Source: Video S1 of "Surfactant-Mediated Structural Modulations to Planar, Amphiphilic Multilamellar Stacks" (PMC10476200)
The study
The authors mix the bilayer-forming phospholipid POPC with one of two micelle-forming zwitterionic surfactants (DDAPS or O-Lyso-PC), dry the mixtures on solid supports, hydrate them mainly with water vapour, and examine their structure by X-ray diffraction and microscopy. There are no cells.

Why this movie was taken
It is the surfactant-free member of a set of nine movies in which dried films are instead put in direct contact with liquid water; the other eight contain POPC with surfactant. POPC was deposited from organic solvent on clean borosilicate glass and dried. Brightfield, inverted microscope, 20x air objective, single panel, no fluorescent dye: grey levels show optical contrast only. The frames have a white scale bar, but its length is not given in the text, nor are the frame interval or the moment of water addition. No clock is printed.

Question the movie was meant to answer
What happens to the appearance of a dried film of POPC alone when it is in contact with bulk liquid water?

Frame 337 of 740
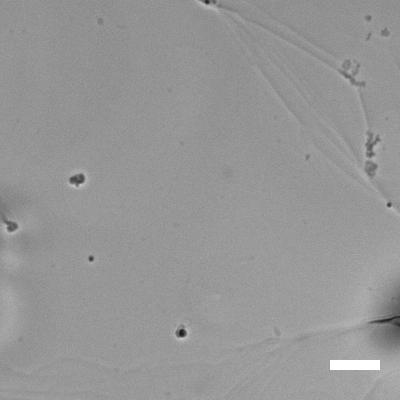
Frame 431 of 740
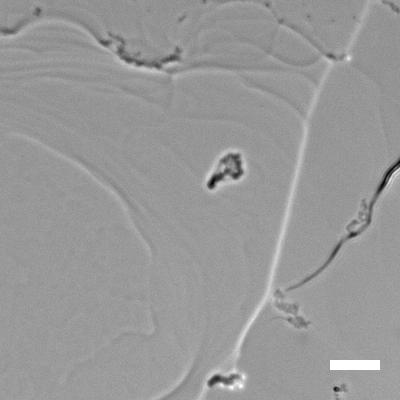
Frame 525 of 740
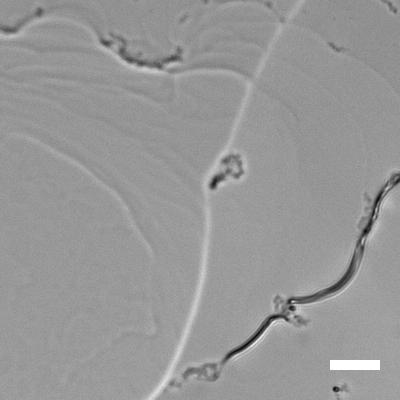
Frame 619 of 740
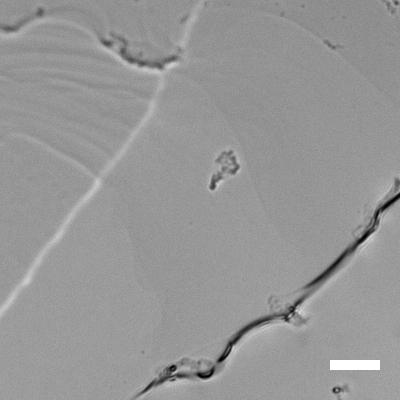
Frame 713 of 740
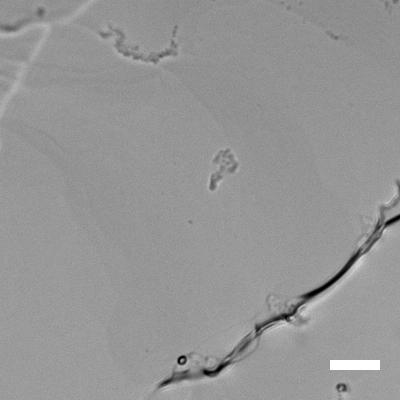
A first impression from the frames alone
The front appears to lay down new strand segments from one aggregate to the next. Seen: faint threads trail from the strand's aggregate toward the front (443-464). One is then strung to the lower aggregate (485) and thickens to a dark strand (507-525). The step repeats beyond the lower aggregate: thin threads at 549-570 become a dark, knotted extension by 591-612. The central aggregate and the granule chain are also crossed by the front but leave no comparable strand, so pinning alone is not enough. Inference: either lipid is drawn out only where a raised seam or sheet edge already exists, or newly wetted film expands in its plane and buckles along a line that extends as the front uncovers more wet film. The older strand could have formed the same way earlier, but that was not seen.

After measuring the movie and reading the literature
A lipid strand lengthens between specks on glass
After a bright wetting front crosses a dried film of pure POPC, a dark strand behind it is twice seen to lengthen from one surface speck toward the next; it may be the bunched-up edge of a partly lifted lipid layer, but what the strand is and what drives each step were not tested.

Two limits come first. No movie repeats this case, and the test that would identify the strand, a lipid dye or height image, cannot be run on these files. What follows rests on two extension events of one strand.

When water reaches dried POPC, a bright line sweeps leftwards across the film, and aggregates lose their dry, dark contrast behind it. I take it to be the water contact line (inference). A dark strand lies behind it, ending on an aggregate. The first reader saw this strand gain new segments from aggregate to aggregate. That is correct.

The first new segment, about 24 um long, is absent in 381-417, although the front's bright band hides part of the line. Faint threads then curve from the strand's aggregate towards the front. Darkness rises from 340 units at 469 to 12,914 at 489 and about 24,000 later; the end by the lower aggregate darkens last. The second extension rises from 285 at 569 to 4,645 at 581. A nearby particle keeps its sharpness and position, so this is not refocusing or drift.

The timing gives no simple cause. The front passed the first segment's line at about 411-441, some 30-60 frames before strong darkening, but was then still only 13-35 px away. The segment began to darken 8-12 frames before the front jumped at 481-485. In the second event the steep rise and the jump coincide, after a slow rise. Release of the front as trigger is therefore not supported in one of two events. The older strand darkens in both events, but also at 613-621 with no extension.

Pinning or waiting is not enough. Extension went with both pins at the strand's end and none of three others. Lines between other anchors stay at background, below 4 grey levels against 64-107 for the segment, and a front line that stood until about 437 left nothing.

The strand bows, splits, straightens and blurs locally, as something loose above the glass might. Film terraces stop at it, and its lower-right side was about 2-4 grey levels darker at 25-45 px in 515-531. That step later vanishes or reverses near the strand. I favour the gathered edge of an upper lipid layer, held by aggregates, at only about 0.45; buckling by swelling is a serious rival.

None of five surfactant movies opened shows such a strand. The text, supplement and Fig. S3 do not describe it. Compressed lipid multilayers are known to buckle and lift (PMC9733850), so this is probably a new case of a known kind, of modest interest.

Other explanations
1. In-plane swelling of newly wetted film that buckles into a ridge between pins (about 0.25). For: bowing, thickening, parallel lines; slow swelling would explain the lag after front passage; buckle delamination is known in compressed lipid multilayers (PMC9733850). Against: no ridge between other newly wetted pins.
2. Lipid left along the arrested contact line (about 0.12). For: both lines lie within about 0-10 px of earlier front lines. Against: the line that stood at x=294 left nothing; threads start as curves off the line and move back 3-9 px between 477 and 485.
3. Myelin-like tube or thread drawn from the strand's aggregate (about 0.13). For: threads start there, and the upper end of segment 1 darkens first and the lower end last. Against: knotted, multi-line later form.
4. A seam present before wetting and merely revealed, or an optical effect (about 0.05). Against: steady particle focus, lag after passage. A seam cannot be excluded, since the front's halo hid the line and dry contrast differs.

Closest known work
PMC9733850 (opened, passages only), the nearest opened paper: DPPC/DOPC multilayer films on PDMS wrinkle and buckle-delaminate when mechanically compressed. Same: supported lipid stacks can form lines of folding and lifting. Different: imposed strain, no water front, no particle-to-particle steps. What is left as new is only the two particle-to-particle extensions near a wetting front. PMC5102442 (abstract only, a check, not opened): simulated ruptures in the upper of two spreading bilayers, pinning sites suspected of a role; no thick strand. PMC10400704 (abstract only): swelling of stacked bilayers. PMC4355740 (abstract only): wrinkles in partly adhered sheets. Nine searches found no account of such steps; work outside open PMC was not reachable.

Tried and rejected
Continuous laying down at the passing front: disfavoured by the lag, though the front was still 13-35 px away. Front release as trigger: came out against in 1 of 2 events. Coupling read from the older strand: dropped, since an equal step at 613-621 has no extension. Dwell-time map: unusable, because the strand's bright halo enters the mask. First straight-line measures of the older strand and the second extension were off the moving strand or at the image border; replaced by polygons. Flat-fielded grey step: suggestive in 515-531, unstable later. Focus, drift and exposure excluded. Row 180 front positions after 485 lock on the central aggregate and are not used.

